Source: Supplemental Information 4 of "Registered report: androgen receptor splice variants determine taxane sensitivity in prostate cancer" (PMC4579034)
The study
The original work asked how prostate cancer cells carrying the full-length androgen receptor (AR) or its shortened splice variants ARv567 and ARv7 respond to the taxane docetaxel, which stabilises microtubules. It included tests in cultured cells of where the receptor sits when microtubules are stabilised or destabilised. The report itself plans only tumour grafts in mice and western blots.

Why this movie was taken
Not stated. It is probably part of the cultured-cell work on receptor location. One panel shows one cell in a single green channel; green is probably a fluorescently tagged AR form, but which form, the cell line and any drug treatment are not given. There are 13 frames; the frame interval is not given and no clock is printed. Scale bar 10 µm.

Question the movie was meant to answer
Probably, where is the green-labelled protein in the cell, and does its distribution change over time?

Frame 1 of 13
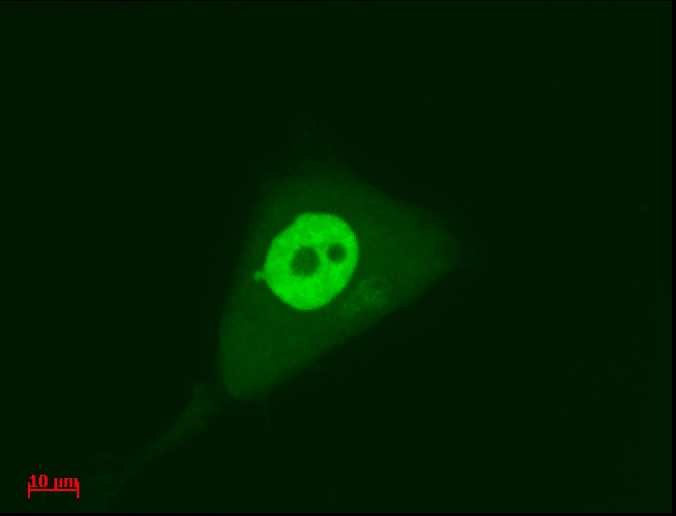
The cell is holding the tagged protein, probably a form of the androgen receptor (AR), mostly in its nucleus. AR is a transcription factor. In other work, full-length AR without hormone sits largely in the cytoplasm with chaperones; androgen binding exposes its import signal, importins carry it through nuclear pores, and transport along microtubules is thought to speed its approach. The splice variants lack the ligand-binding domain and can enter without hormone. Which part of AR binds microtubules is disputed: one group maps it to the DNA-binding and hinge region, so that ARv567 would keep it, and another maps it to the ligand-binding domain, so that both variants would lose it (PMC4695123). The movie probably asks whether this distribution shifts over time, perhaps after a drug, though none is stated.

At the start, import and retention clearly outweigh export: the nucleoplasm is about five times brighter than the thin cytoplasmic pool, which still fills the spread cell body and its long process. The protein drops to about half or less in two round compartments, almost certainly nucleoli, as expected for a factor associated with chromatin and nucleoplasm. A small labelled bud on the nuclear edge is probably a nuclear bleb. A faint granular patch beside the nucleus may be Golgi or endolysosomal membrane, or autofluorescence. The location alone cannot distinguish a constitutively nuclear variant from hormone-activated full-length AR.

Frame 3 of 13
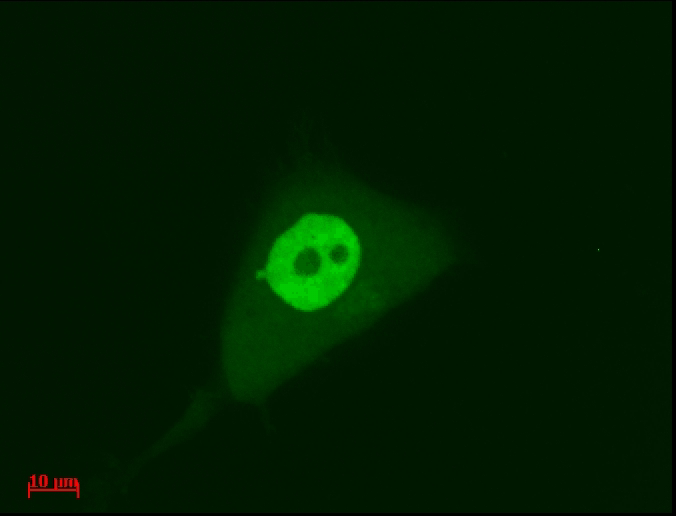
The cell keeps the tagged protein concentrated in its nucleus, so the balance of import, retention and export has not visibly shifted. The nucleoplasm and the cytoplasm both dim, by about 7% and 5%. Net export would brighten the cytoplasm as the nucleus dims, so this parallel loss instead fits mild photobleaching or a small change of focus or illumination; protein loss is possible but untested. Both presumed nucleoli still largely exclude the protein, and the presumed bleb stays attached and labelled, so the nucleus remains intact.

The granular patch beside the nucleus loses roughly a third of its excess brightness over the surrounding cytoplasm, in two steps, yet stays distinct. If these are Golgi or endolysosomal membranes, they have probably moved partly out of the optical section, or a small, easily bleached signal has been lost. Because the patch fades without any nuclear gain, it probably is not a major reservoir feeding the nucleus. At the cell's margin, the edge beside the fringed end draws in by a micrometre or two, and a fine straight fibre next to the tapered corner is lost from view, so the edge is being remodelled locally while the cell body stays spread.

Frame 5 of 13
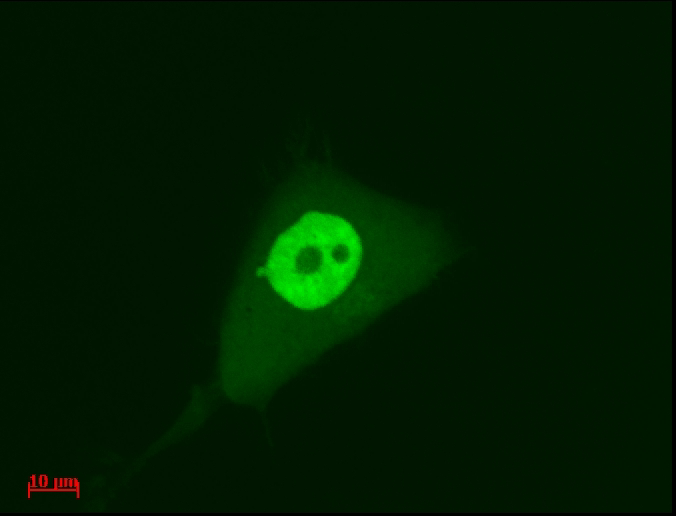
The cell still concentrates the tagged protein in its nucleus, with no visible net transfer between compartments. The nucleoplasm and the cytoplasm both brighten by about 11%, whereas import alone should brighten the nucleus at the cytoplasm's expense. A small focus or illumination change explains this most simply; new synthesis is possible but less likely given the earlier dip. This reversal weakens my earlier suggestion of photobleaching or protein loss. The granular patch beside the nucleus keeps about the same contrast as before while the rest of the cell recovers, so it neither empties into the nucleus nor refills.

The nucleoplasm looks more mottled, perhaps because the protein follows uneven chromatin, but most of the pattern was already there in the dimmer nucleus, so there are no convincing new foci. In the cytoplasm between the nucleus and the base of the cell, a small spot that excludes the protein comes into view, probably a vesicle or lipid droplet entering the optical section. Both presumed nucleoli still largely exclude the protein, and the presumed bleb remains attached. At the fringed end, thin projections stand out as separate strands; they are probably filopodia or retraction fibres, and sharper focus may account for part of that.

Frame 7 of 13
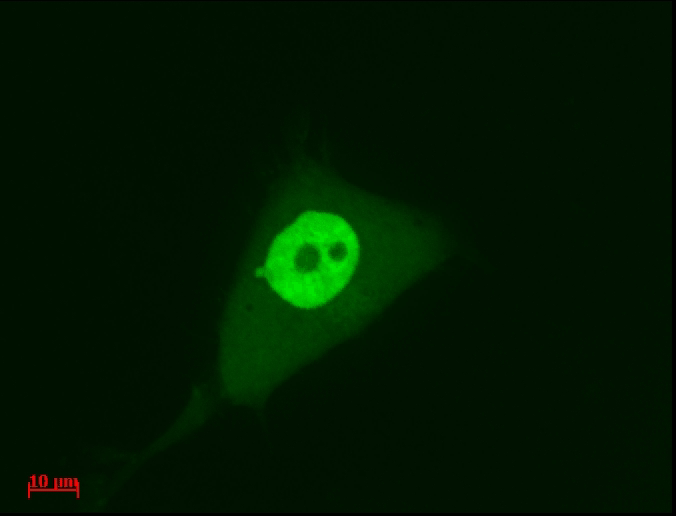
The cell still keeps the tagged protein mainly in its nucleus, and neither compartment visibly gains at the other's expense. Import, export and retention therefore appear to remain near a steady state, although continuous exchange across the pores could be hidden beneath it. The nucleus and its two presumed nucleoli shift together by roughly half a micrometre while the bleb stays attached. Cytoskeletal forces on the nucleus could do this, but so could slight cell or stage drift.

The tapered corner is where the cell changes most: its base-facing edge withdraws by about 2 µm, leaving faint fibres beyond the corner, which probably reflects local retraction while the rest of the cell body remains spread. In the cytoplasm, the small spot that excludes the protein becomes rounder and slightly larger, about 1.5 µm across. It is probably a vesicle or lipid droplet more fully in the optical section, which suggests that the surrounding pool is soluble protein filling the cytosol around organelles. The granular patch beside the nucleus grows slightly fainter against the cytoplasm and shifts along the nuclear rim toward the base, so its membranes probably move within the cell as well as through focus.

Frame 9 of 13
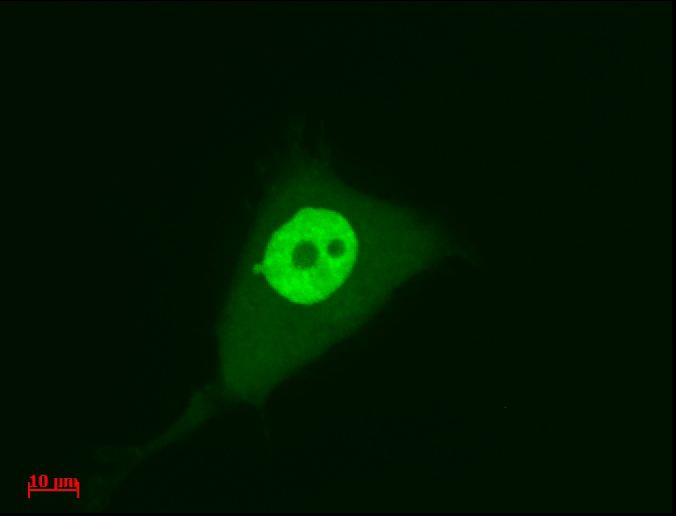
The cell keeps the tagged protein concentrated in its nucleus, and the cytoplasmic pool shows no clear reciprocal change, so import, export and retention still look balanced. The nucleus itself moves roughly 0.9 µm toward the fringed end of the cell, carrying its presumed nucleoli and bleb along. The cell's base moves less than half as far and the root of its long process stays almost in place, which weakens the stage-drift explanation I offered earlier. Actomyosin flow or microtubule motors pulling on the nuclear envelope probably move it, although neither is labelled here.

The base-facing edge of the tapered corner withdraws by about another micrometre, and the slender extension at its tip becomes more distinct, as a retraction fibre would when the edge behind it recedes. The projections at the fringed end resolve into shorter, denser strands that reach no farther than before, so they give no evidence of growth. The protein-excluding cytoplasmic spot fades and disappears over the same interval, so a vesicle or droplet has probably left the optical section. The granular patch beside the nucleus is at its faintest but can still be followed as it slides along the nuclear rim. The nucleoplasm remains mottled, without convincing new foci.

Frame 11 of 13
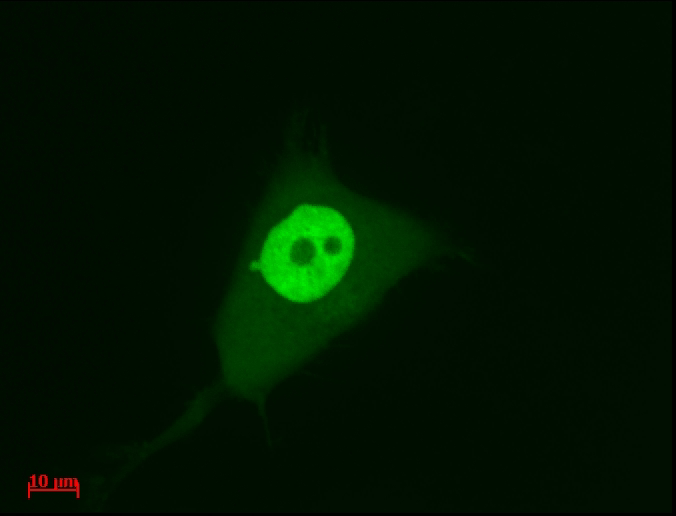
The cell shifts its whole body toward the fringed end while the root of the long process stays almost fixed. The nucleus moves by another 0.8 µm or so, about equally toward the bleb-bearing side and the fringed end; the base draws in by about a micrometre, and the cytoplasm at the fringed end edges forward slightly less. Because the presumed nucleoli and bleb travel together with the body, contraction at the rear and tapered corner probably helps to carry the nucleus, through actomyosin or microtubule motors, neither of which is labelled.

The base-facing edge of the tapered corner withdraws further, by more than a micrometre, and two thin side fibres now stand out from the receding edge, one nearly 10 µm long; they are most likely retraction fibres. At the fringed end, the projections reach about 2 µm beyond their last extent, but that only regains the reach seen earlier, so extension cannot be told from a change of focus. The slender spike at the cell's base becomes clearer without lengthening evidently.

None of this remodelling visibly redistributes the tagged protein: the nucleus remains far brighter than the cytoplasm and both presumed nucleoli still exclude the protein. The granular patch beside the nucleus sharpens slightly and continues along the nuclear rim. Fine unlabelled streaks near the larger nucleolus probably reflect uneven chromatin, with no convincing new foci.

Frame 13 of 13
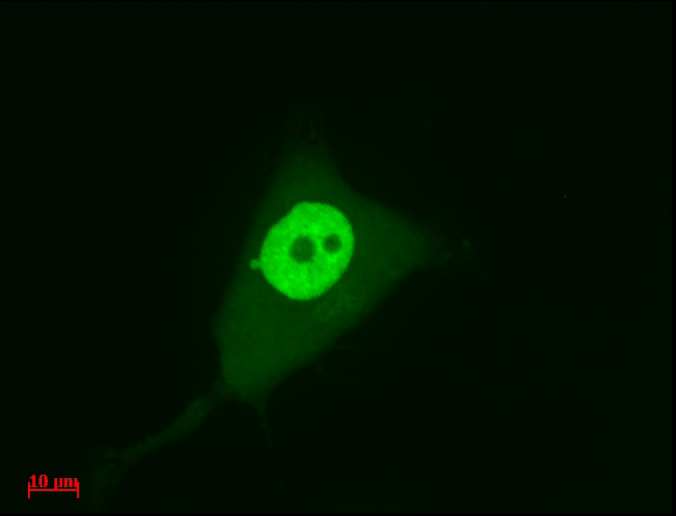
The cell ends the movie with the tagged protein still concentrated in its nucleus, nearly five times brighter than the cytoplasm, and largely excluded from both presumed nucleoli, so nuclear import and retention have held against export throughout. The nucleus creeps roughly another 0.5 µm toward the fringed end, mostly early in the interval, with its bleb attached and the process root nearly fixed. The cytoplasm at the fringed end advances farther, by about 1.6 µm, as a narrowing neck that reaches in among the bases of the projections. This fits slow forward movement of the cell body, with the nucleus pulled or pushed along.

The granular patch beside the nucleus sharpens into short curved strands, strengthening the idea of Golgi or endolysosomal membranes. At the tapered corner, the spike gives way to small separate spots, perhaps membrane remnants of a retracting fibre, while the edge itself has stopped withdrawing. Along the neighbouring edge, the two side fibres persist and the upper one now shows about 9 µm of its length. The fringe projections look shorter and fainter, partly because the advancing cytoplasm covers their bases; retraction or a focal shift may add to it. The unlabelled streaks near the larger nucleolus persist as part of a nucleoplasmic pattern that travels with the nucleus, as uneven chromatin would. Without the construct or treatment, this stability cannot reveal whether nuclear retention depends on hormone or microtubules.

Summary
The cell keeps the tagged protein, probably an AR form, concentrated in its nucleus from frame 1 to frame 13; real times are unknown. In other work, importins carry AR through nuclear pores, and chromatin binding helps retain it. Here, import and retention hold against export: the nucleoplasm stays about 4.5 to 5 times brighter than the faint cytoplasmic pool, and two presumed nucleoli largely exclude the protein. Nucleus and cytoplasm dim together by frame 3 and brighten together by frame 5, so focus or illumination explains this better than transport.

Meanwhile the cell remodels around this stable distribution. From frame 7 to frame 13, the nucleus moves roughly 2 µm, mainly toward the fringed end, while the root of the long process stays nearly fixed. Over the same frames the cytoplasm at the fringed end advances by nearly 3 µm as a narrowing neck. The base-facing edge of the tapered corner withdraws by about 5 µm, mostly between frames 5 and 11, and retraction-like fibres appear along the receding side. Cytoskeletal forces therefore probably reshape the cell and move its nucleus together. The thin projections at the fringed end fluctuate in reach without lasting growth.

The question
The tagged protein sits mainly in the nucleoplasm, with a weak cytoplasmic pool, and its distribution does not visibly change. Frames 1, 7 and 13 show this best: the nucleus stays far brighter than the cytoplasm, and the presumed nucleoli still largely exclude the protein. In companion movies, whose constructs are also unstated, one cell holds the protein mainly in the cytoplasm, and in another the nucleus comes to stand out as the cell rounds up, so this kind of recording can show other distributions and changes. The movie answers the location question clearly for this one cell, but the question of change only partly, because the frame interval is unknown and balanced import and export would look the same. Without the construct, hormone state or drug, it cannot show whether microtubules or ligand set this location. In other work, hormone-activated full-length AR gathers into nuclear foci that receptors lacking the ligand-binding domain do not form (PMC11506798), so the lack of clear foci here leans weakly toward a variant, but the resolution is too low to decide.

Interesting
1. The nucleus carries a small labelled bud in every frame. It may be a bleb from a weakened lamina or a tethered micronucleus, perhaps related to drug or overexpression. I am confident it persists, but unsure of its identity. Lamin and DNA staining, with z-stacks and untreated controls, would test this.

2. The nucleus moves toward the fringed end as the cell body advances and narrows there and withdraws at the tapered corner. Motors or actomyosin could drive this; I am fairly confident of the movement, since the process root stays put, but not of its cause. Labelled microtubules and actin, with dynein or myosin II inhibition and a fixed stage reference, would test it.

3. A granular patch beside the nucleus persists throughout, faintest around frames 9 and 10, and slides 4 to 5 µm along the nuclear rim toward the base, ending as short curved strands. The sliding points to a real structure rather than focus alone. It may be Golgi or endolysosomal membrane carrying tagged protein, or autofluorescence; my confidence in its identity is low. Organelle markers, z-stacks and an untransfected cell would distinguish these.

